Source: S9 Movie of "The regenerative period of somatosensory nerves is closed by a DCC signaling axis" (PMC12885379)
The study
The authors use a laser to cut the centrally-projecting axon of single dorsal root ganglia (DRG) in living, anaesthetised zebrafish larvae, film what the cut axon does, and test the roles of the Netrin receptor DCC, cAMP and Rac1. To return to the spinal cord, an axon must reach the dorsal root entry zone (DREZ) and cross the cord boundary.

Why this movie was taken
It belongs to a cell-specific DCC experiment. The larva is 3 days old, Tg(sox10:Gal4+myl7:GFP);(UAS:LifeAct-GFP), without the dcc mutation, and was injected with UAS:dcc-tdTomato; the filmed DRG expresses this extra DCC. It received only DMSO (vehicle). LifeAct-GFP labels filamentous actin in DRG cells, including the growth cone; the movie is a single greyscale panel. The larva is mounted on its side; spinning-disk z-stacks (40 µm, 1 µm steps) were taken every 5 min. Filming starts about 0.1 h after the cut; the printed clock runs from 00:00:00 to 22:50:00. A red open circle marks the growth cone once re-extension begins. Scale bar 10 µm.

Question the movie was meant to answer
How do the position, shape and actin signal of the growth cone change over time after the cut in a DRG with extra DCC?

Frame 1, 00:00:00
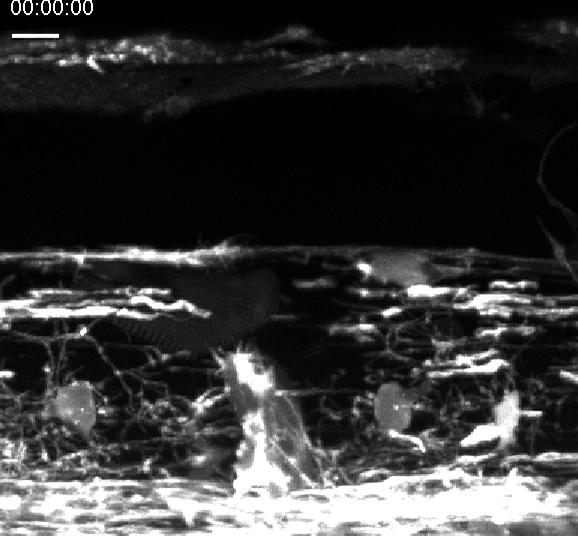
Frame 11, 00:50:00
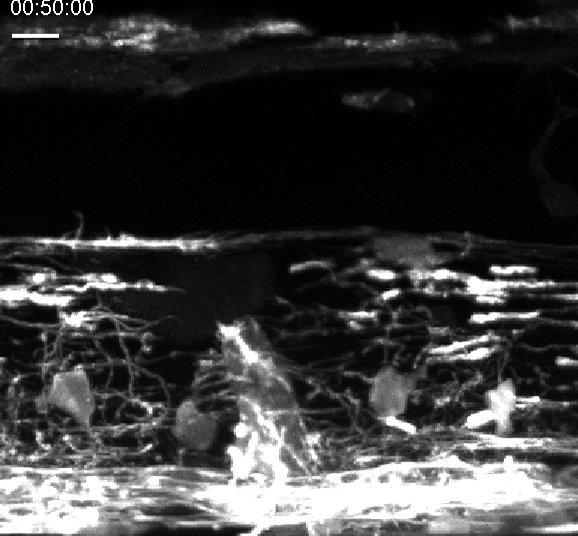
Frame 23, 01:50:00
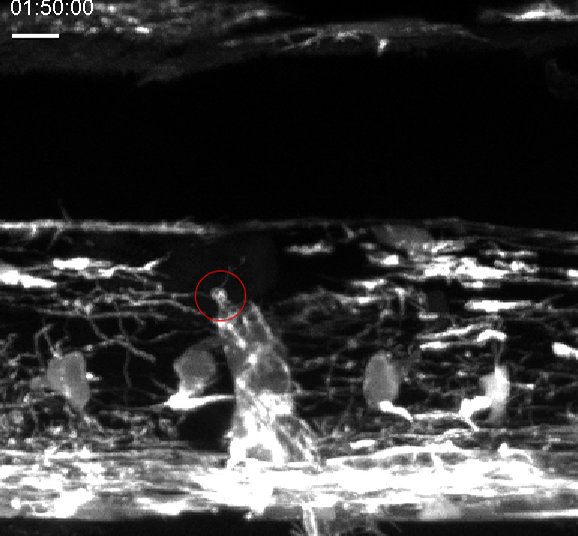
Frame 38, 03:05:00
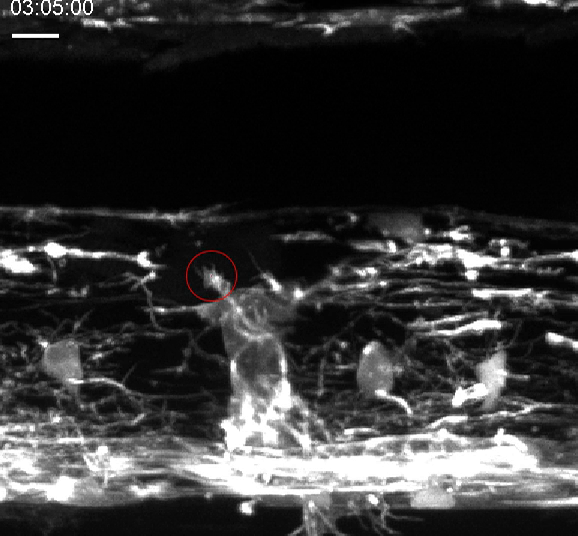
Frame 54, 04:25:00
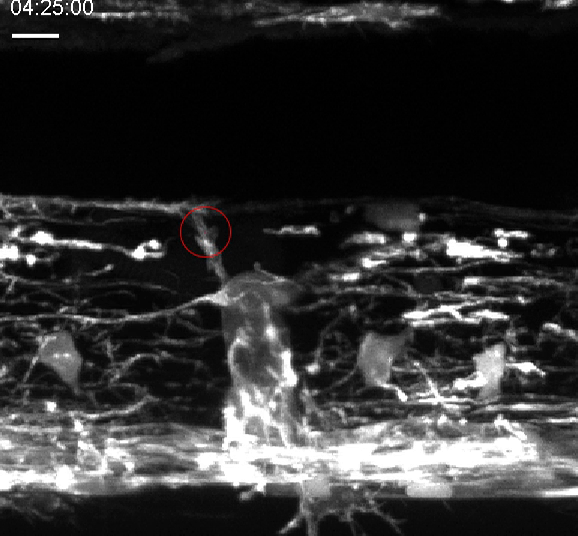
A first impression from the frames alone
The axon may have docked on its own severed distal piece (or a sister axon) and lost its hold when that piece disappeared. At the start a strong process runs along the dorsal cord edge on one side and ends in a spiky tip almost above the DRG. A strand bridges the cone to it by about 03:45, and the cone's crossbar sits beside it at 07:00-07:45. The process then fades: it is still clear at 07:20, weak at 07:45 and essentially gone by 08:25. The crossbar collapses in the same window, and the cone never again makes so broad a contact at the edge. The notes leave this process unidentified. Its place and blunt end fit the separated central branch of the cut axon, which would degenerate over hours, though a neighbouring DRG axon or glial process is possible. If it is the distal stump, the cone found it, adhered for hours and lost its substrate when the stump degenerated. A failed attempt at reconnection or fusion is a stronger guess still.

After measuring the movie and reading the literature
Regrowing axon met a probably living fibre
In one movie, a cut sensory axon regrew to the edge of the spinal cord and overlapped another actin-rich fibre's tip for about four hours; that fibre looked more like a living process than a dying leftover of the cut axon, and its withdrawal and the collapse of the axon's broad tip fell within the same half hour.

Three tests that would settle this cannot be run on a one-colour projection: whether cone and process share a depth, which soma the process belongs to, and whether removing it changes the cone. What follows is one event in one movie, absent as a full sequence from 5 of 5 others opened.

A cut sensory axon regrowing to the zebrafish cord meets a crowded surface. Here it first overlaps the spiky end of an actin-rich process on the dorsal edge, above the ganglion. The first reader proposed that this was the axon's own severed far piece, whose decay cost it its grip.

The association is seen. Cone and process overlap from 03:40-03:45 to about 07:45, and a crossbar 5-9 µm wide stands beside the process at 07:15-07:55. The timing needs correcting. The process dimmed in steps at 01:30 and 02:30-02:45, before contact. Its shaft then held until 08:40. Its end parted from the cone at 07:50-07:55, shortened, and the last 15 µm went between 08:40 and 08:45. The crossbar shrank from 31 to 4 px between 07:50 and 08:10. Frame mean and right-hand edge strand were stable, so bleaching or general refocusing is unlikely.

The stump identity is not supported. The tip carries moving filopodia for hours. In S3, fibres crossing the lesion bead and go within about 1.5 h; in S6 a similar blunt strand grows across the gap. Published lateral-line axons fragment near 3 h, and lasting distal segments fused in 0 of 7 cases. Against this reading, the remnant looked beaded at 08:40 and vanished in one step. I put a living process, neighbouring axon or oligodendrocyte-lineage, at 75% and a stump at 20%.

Cause is untested and not favoured (25%). Release precedes full collapse, but a second width measure starts to shrink in the same frames as the gap. The crossbar was as narrow as 9-13 px at 06:20-06:40 with the process present, and the cone broadened to 29-33 px later without it. In S4 the cone comes and goes beside a continuous dorsal bundle.

The paper does not describe the episode; Fig 6B shows stills at 0, 0.1, 13 and 22 hpi and intensity traces only. The nearest opened work, PMC6996490, reports contact and retraction at the DREZ. What is left is a single overlap and parting. The original z-planes and sparse labelling would decide it.

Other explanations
Identity:
(a) Severed distal stump of the cut DRG axon lasting 8 h: about 20%. For: ends above the DRG; beads and abrupt loss at frames 105-106. Against: motile tip, late timing, shortening towards the bright side; a cut DRG axon should leave branches both ways, yet the bright process is on the left only. The early step losses (01:30, 02:30-02:45) may have been stump, but precede contact.
(b) Oligodendrocyte-lineage process or nascent sheath, within the 75%. For: sox10 drivers label these cells (established); blunt horizontal bars and moving somata in the field; a bright soma at its left end, frames 92-125. Against: joining to that soma is not resolved.
(c) Neighbouring DRG axon, within the 75%. For: position at the cord edge, S6 behaviour. Against: source out of frame.
(d) Apparent loss by local depth change: about 5%. Right edge and frame mean are stable.
Link between withdrawal and collapse:
(e) Coincidence or a shared cause: about 75%. For: widths of 9-13 px at frames 77 and 81 with the process present and 29-33 px later without it; the paper treats actin peaks at the DREZ as short-lived.
(f) No physical contact, overlap in projection only: not excluded.
(g) Attempted fusion: under 3%. No sign of continuity; 0 of 7 in PMC7382949.

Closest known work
Nearest opened: PMC6996490 (passages). Same lesion and LifeAct label; the axon re-extends, touches the DREZ, retracts. Left as new: only the overlap with, and parting from, another labelled process, in one event.
PMC3780720 (opened at passages): fragmentation at about 3 h, clearance at about 5 h in severed larval lateral-line axons. Gives the clock; different nerve.
PMC7382949 (opened at passages): Sarm1 mutants with lasting distal segments, 0 of 7 regrowing axons fused; they grew past. Against fusion; different nerve.
PMC4181976 (abstract only): oligodendrocyte progenitor processes retract on touching motor exit point glia. Same kind (contact, then withdrawal); different site, no growth cone.
PMC6362287 (abstract only): invadopodia in pioneer DRG entry; no injury.

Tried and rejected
Phase-correlation registration disagreed between windows, so strips were aligned to the dorsal edge. The automatic tip finder jumps between 89 and 239 px at frames 86-97; only frames 100-105 are used. Kymograph values at x 20-80 are contaminated by a soma and not used. A loss in the right-hand edge strand was sought as a sign of refocusing and not found at the event. Docking on, and fusion with, the distal stump were tested by morphology, timing and S3/S6, and not supported. A rate of chance coincidence between cone narrowing and process changes was not computed.

